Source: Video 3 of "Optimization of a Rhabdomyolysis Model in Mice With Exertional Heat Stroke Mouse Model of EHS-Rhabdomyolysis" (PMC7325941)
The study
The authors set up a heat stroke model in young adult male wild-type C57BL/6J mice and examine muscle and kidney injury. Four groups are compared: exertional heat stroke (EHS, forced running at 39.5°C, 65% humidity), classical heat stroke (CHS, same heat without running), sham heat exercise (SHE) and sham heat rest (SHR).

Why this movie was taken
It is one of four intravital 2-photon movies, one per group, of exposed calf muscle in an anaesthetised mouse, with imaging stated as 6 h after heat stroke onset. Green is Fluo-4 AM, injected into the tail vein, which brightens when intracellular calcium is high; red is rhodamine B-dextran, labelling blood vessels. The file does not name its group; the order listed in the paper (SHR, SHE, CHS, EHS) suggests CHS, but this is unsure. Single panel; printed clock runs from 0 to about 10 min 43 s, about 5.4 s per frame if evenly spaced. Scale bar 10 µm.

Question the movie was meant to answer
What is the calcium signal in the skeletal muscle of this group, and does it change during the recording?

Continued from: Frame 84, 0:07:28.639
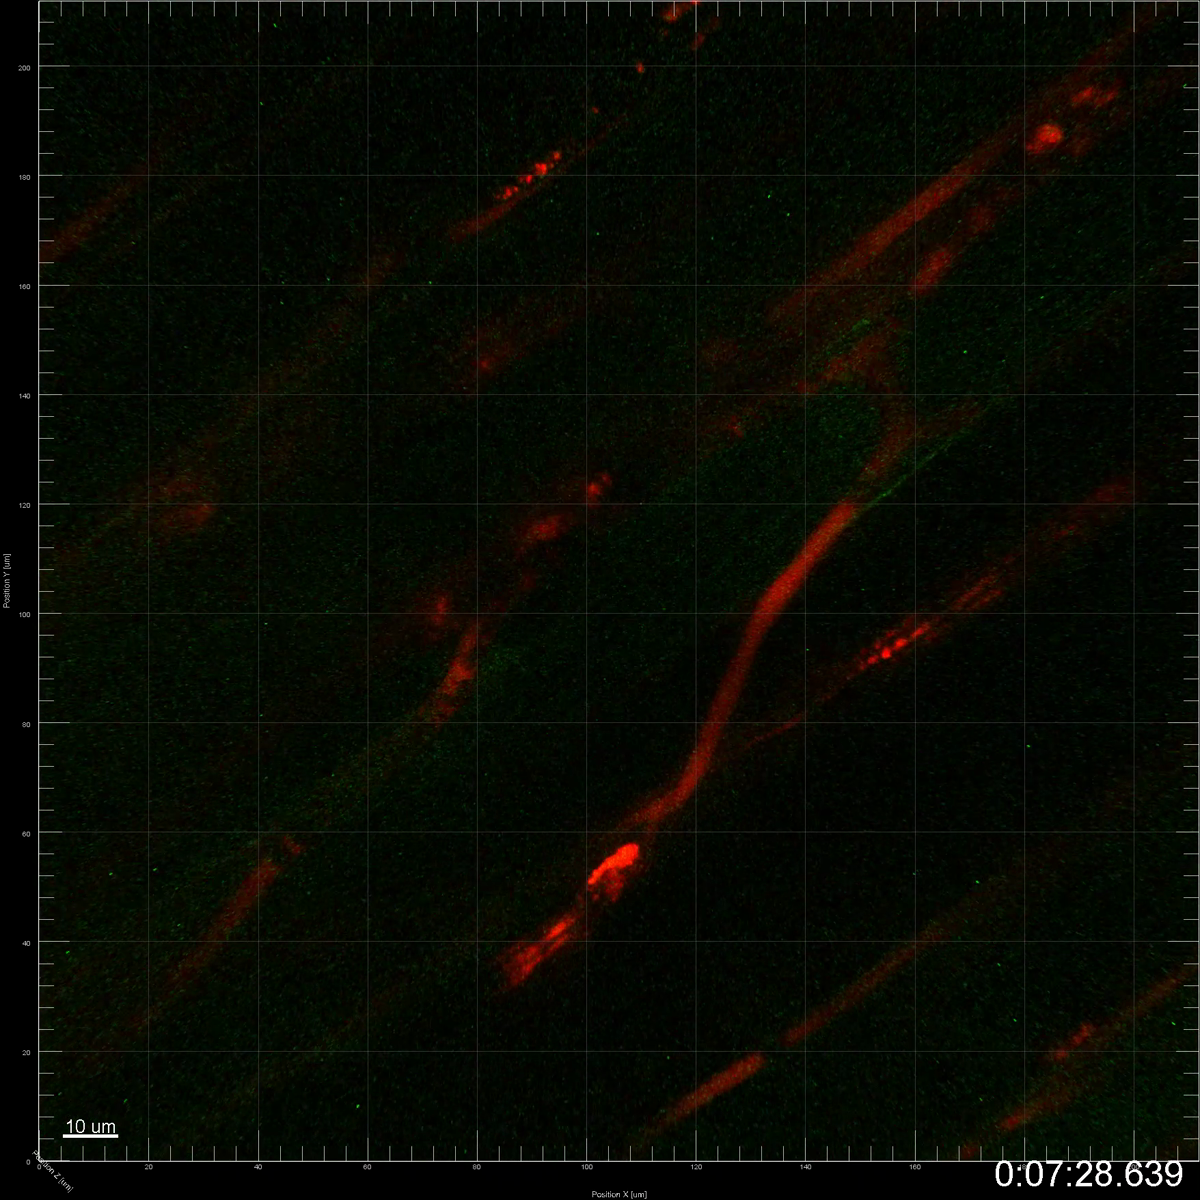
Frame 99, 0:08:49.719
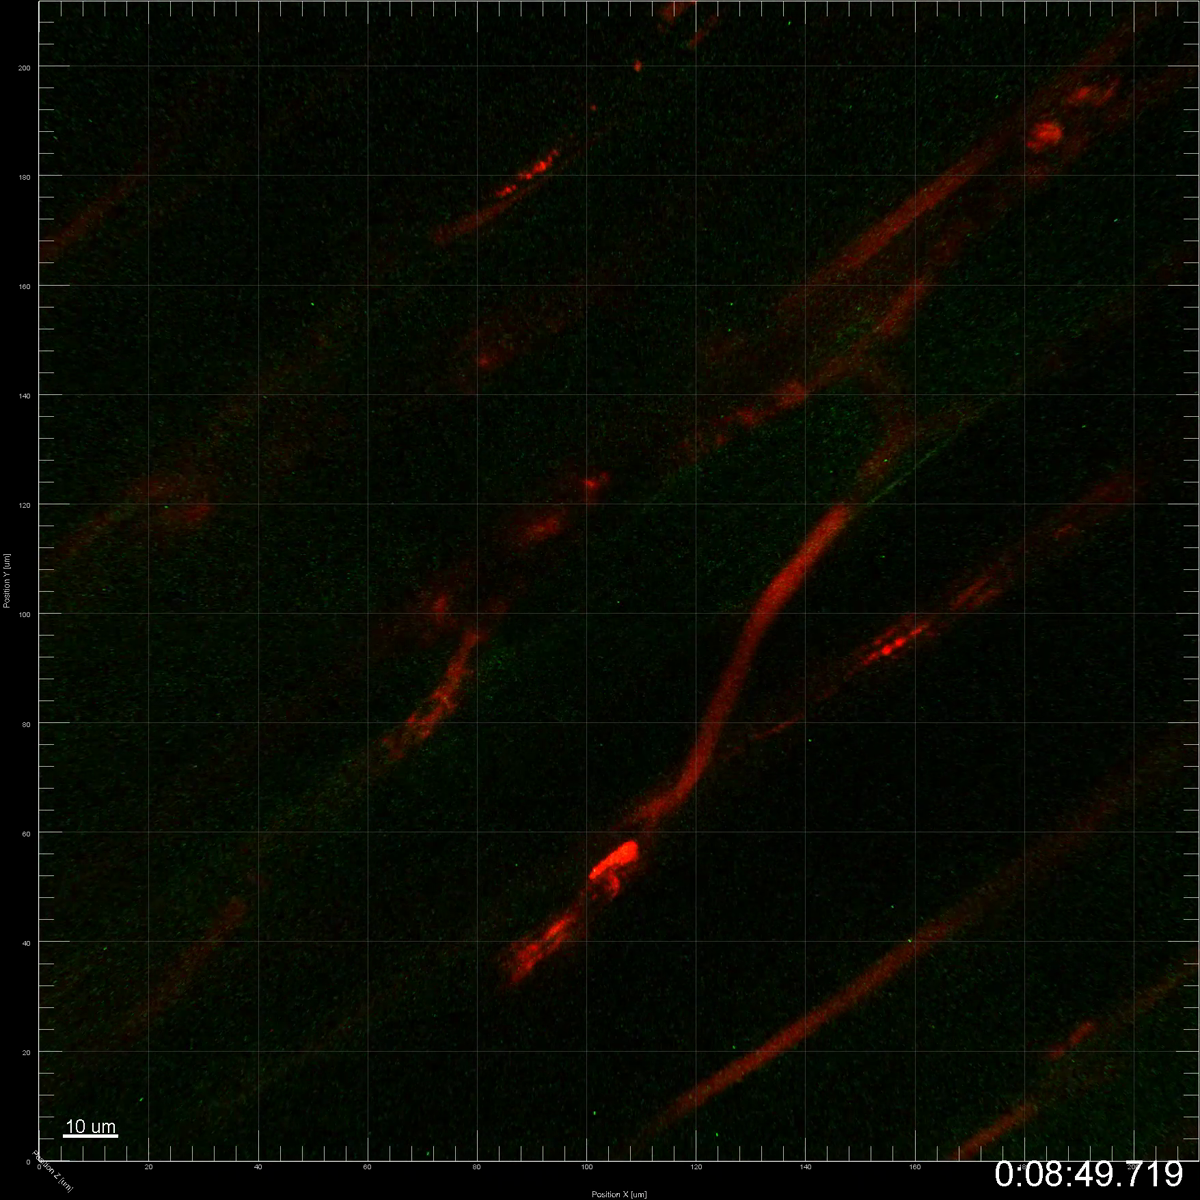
The two capillaries now run out of step. The run in the central vessel dies within about 16 seconds: its plasma columns and packed cells move roughly 10 µm farther from the fork, then hold almost still for the last minute. New plasma also settles along the bridge upstream, consistent with the train having been fed from the fork side.

The vessel near the lower edge does the reverse. Its blood-cell gap persists until about 8:01. In the next 5 seconds the plasma behind it advances roughly 29 µm, more than 5 µm/s, and its sharp front then moves about 12–14 µm in each of the next two steps, opposite to the direction the central train had taken. By 8:23 plasma fills the visible stretch, and it stays smooth afterward, so either cell-poor plasma sits still or flow is too fast to resolve. Because the central train did not move with it, a single pressure change shared by the whole bed cannot explain every slip. Local release of a red-cell jam or a separate arteriolar branch is likelier here.

The fibres beside this refilled vessel show no Fluo-4 wave or sustained rise, so no calcium response is detected, with dye loading still unproven.

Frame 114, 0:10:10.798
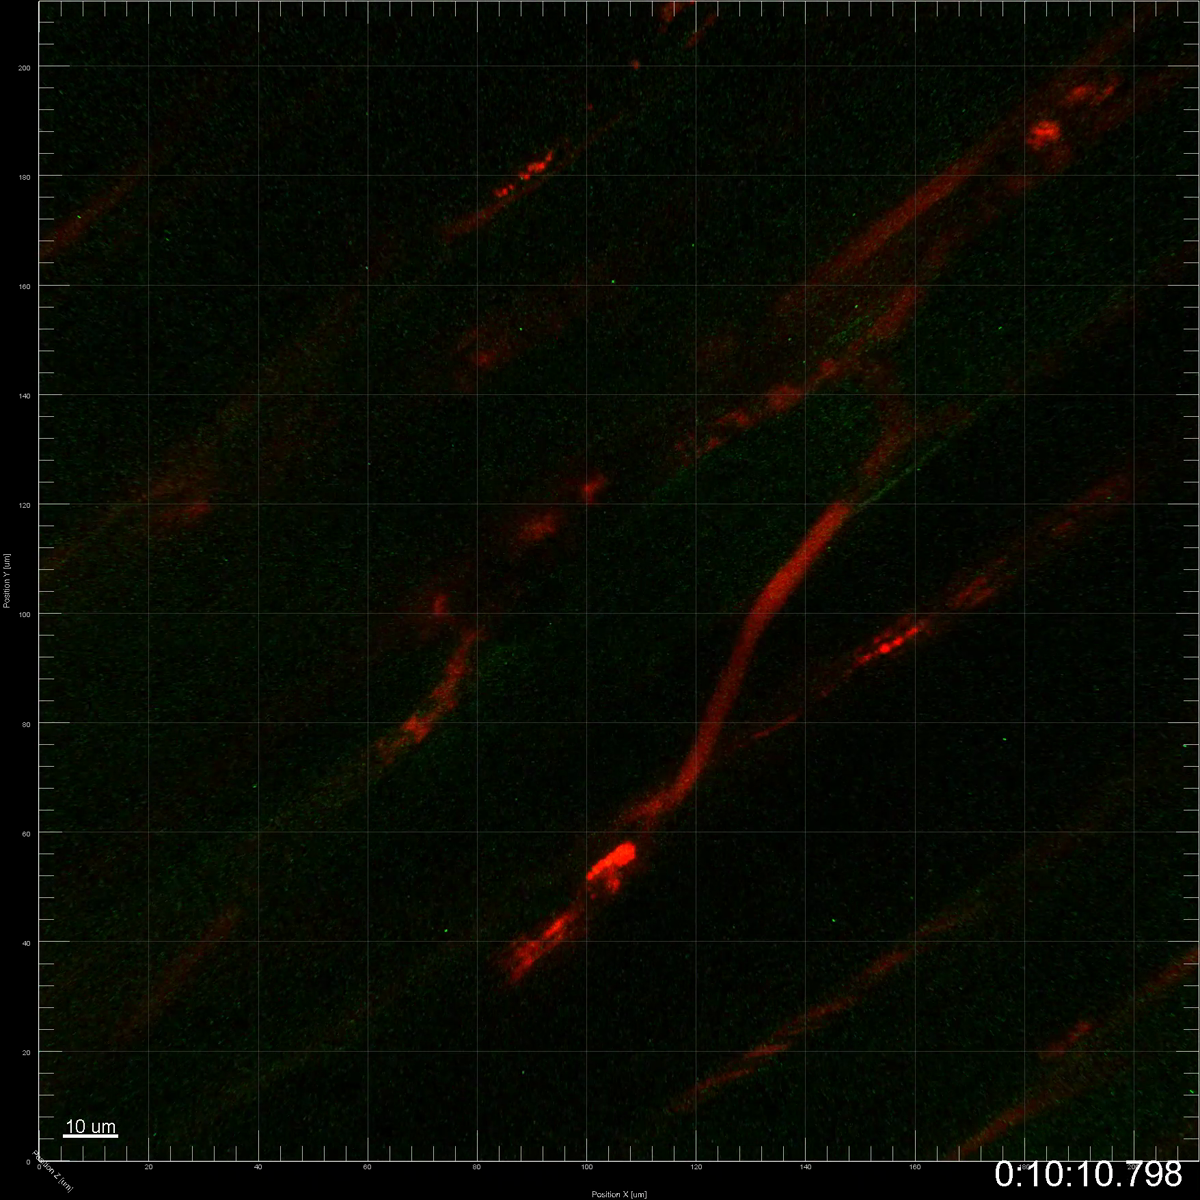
The capillary near the lower edge breaks into quick flow while its neighbours stay nearly stalled. Its smooth dextran column persists until 9:38, and one 5-second step later thin, slanted plasma streaks, separated by probable red cells, run along the roughly 100 µm in view. If one red-cell train swept through, it moved at close to 20 µm/s or more. The streaks then form a new pattern in every frame, so cells are passing rather than sitting in a queue; the slant itself fits cells moving while each image is scanned. The speed and direction are too fast to follow at this frame rate. Narrowing or a focus change explains this poorly, because nearby vessels stay sharp and the pattern keeps renewing.

The central plasma hardly moves, so this capillary again changes independently. Stopped, intermittent and flowing capillaries side by side are also described in sepsis (PMC3224481), another systemic inflammatory state, but this movie does not show the cause here.

The fibres beside it show no Fluo-4 flash or sustained rise. The movie therefore still shows changing perfusion without a detected calcium response.

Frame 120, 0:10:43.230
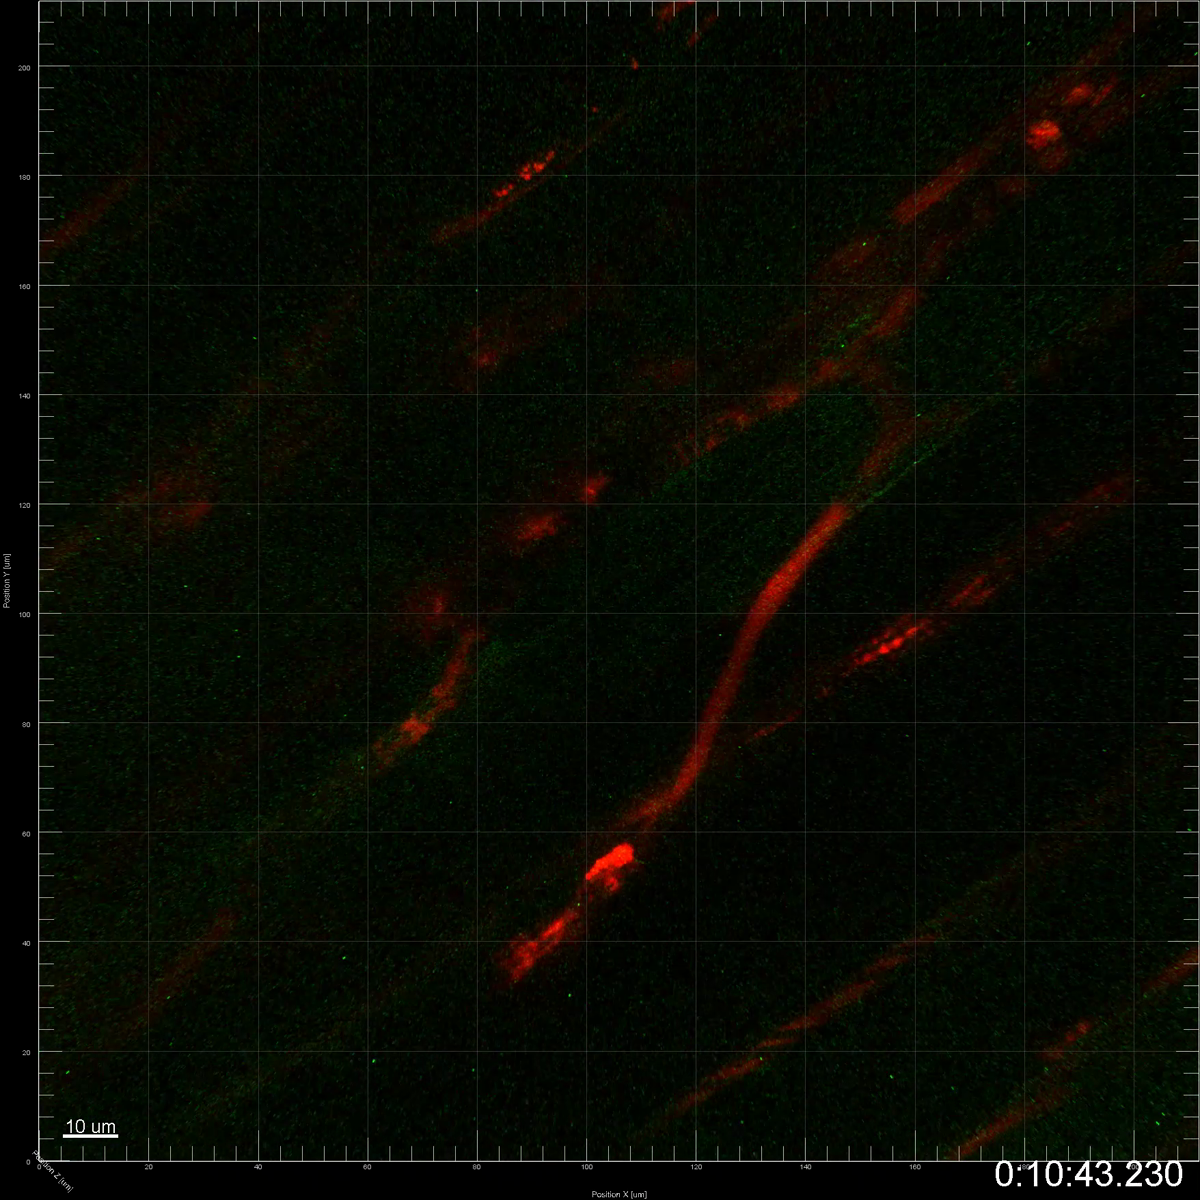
Red cells probably now interrupt the plasma in the upper capillary, which runs past the fork and had kept a long, smooth column until about 10:32. Within the next 5-second step the column loses roughly 20–25 µm at its end nearer the fork and stops sharply, with a dark gap and a dim plasma remnant beyond; this layout then nearly holds. Either the column slipped at 4 µm/s or more, or cells displaced plasma from that stretch. The central vessel and the smoothly filled neighbour stay almost still, so this is another change confined to one vessel.

In the capillary near the lower edge, the plasma slivers shorten, merge and re-form in every frame, so red cells are still passing through it.

The fibres end as they began, with no Fluo-4 wave or sustained rise; their average signal is within a few percent of the start, and the brighter fibre near the fork is still about twice its neighbour. Over nearly 11 minutes, the movie therefore shows low, steady calcium signal under sluggish, patchy perfusion. Without a positive control for dye loading in this animal, it cannot exclude raised calcium in poorly loaded fibres.

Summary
Muscle fibres keep cytosolic calcium low by pumping it into the sarcoplasmic reticulum, while capillaries supply the oxygen that sustains this. Throughout the 10 min 43 s, the fibres' Fluo-4 signal stayed faint, with no wave, flash or lasting rise, whereas the blood supply changed repeatedly.

Blood in the central capillary crept away from the fork from the start, by hundredths of a micrometre per second, and accelerated after about 4:20. It slipped at 4:41–4:52, ran at roughly 2–6 µm/s around 5:02–5:13, and slowed almost to a stop by 5:51. A 5 µm slip came at 6:24–6:29, and a faster lurch from about 7:12 to 7:28 died within the next 16 seconds. The capillary near the lower edge slid back and forth, then changed independently: plasma swept through it at 8:01–8:17, opposite to the central run, and from 9:44 red cells passed through in a pattern that renewed every frame, so it was flowing again. A capillary just beyond it flickered throughout, probably because it never stopped. The upper capillary lost part of its plasma column after 10:32. Shared pressure changes could explain some slips, but local red-cell jams or separate feeding branches probably explain others.

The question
The movie answers partly. The fibres show a low, steady Fluo-4 signal with no detectable change: vessel-free areas drift by only a few percent from start to end, including during flow at 7:28. That argues against large calcium release or contraction in the imaged fibres during this window. One fibre near the fork stays about twice as bright as its neighbour, which could reflect calcium, dye loading or depth. In the paper's companion movies, fibres in Videos 1 and 2 are similarly faint and steady, whereas a fibre in Video 4 roughly doubles its Fluo-4 signal in under nine minutes and develops bright bands. The dye can therefore report a fibre change in this preparation, and none of that kind happens here. The dim signal does not prove normal resting calcium, because patchy perfusion could limit Fluo-4 delivery, nothing shows that these particular fibres were loaded, display settings may differ between movies, and single-wavelength Fluo-4 gives no absolute concentration. Events shorter than the 5-second interval could also be missed. The group is only probably classical heat stroke, and this movie alone cannot show whether heat or exercise altered calcium.

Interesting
1. Capillary blood stops, slips and restarts vessel by vessel, and neighbouring capillaries can move in opposite directions. The sampled capillaries in Videos 1 and 2 keep renewing their red-cell pattern, so the stasis is unusual beside them. The movement is clear, the cause is not: arteriolar tone, sticky or stiff red cells, white-cell plugs, anaesthesia or surgical compression could each produce it. In sepsis, stopped and intermittent capillaries also lie beside well-perfused ones (PMC3224481). Labelled red cells, leukocytes and platelets, faster line scans, upstream arteriole imaging and sham animals would separate these.

2. Granules hold rhodamine-dextran beside vessels while blood passes. Their persistence is clear; uptake by endothelium or perivascular macrophages is a guess, and dextran trapped in leaky or blind segments is possible. Similar granules in Video 1 give signal in both channels, so autofluorescent or dye-loaded cells are also possible and heat stroke need not be the cause. Endothelial, macrophage and lysosomal markers, plus undyed tissue and dextrans of different sizes, would test this.

3. A faint Fluo-4 band lies beside the central vessel. It is equally strong when plasma fills the lumen and merely becomes visible once the dextran leaves, as at 7:28 and 10:43. Endothelium or the adjacent fibre edge may have taken up more dye than deeper fibre, but confidence is low because autofluorescence could mimic it. Undyed controls, endothelial labels and a calcium ionophore would test both the source and fibre loading.

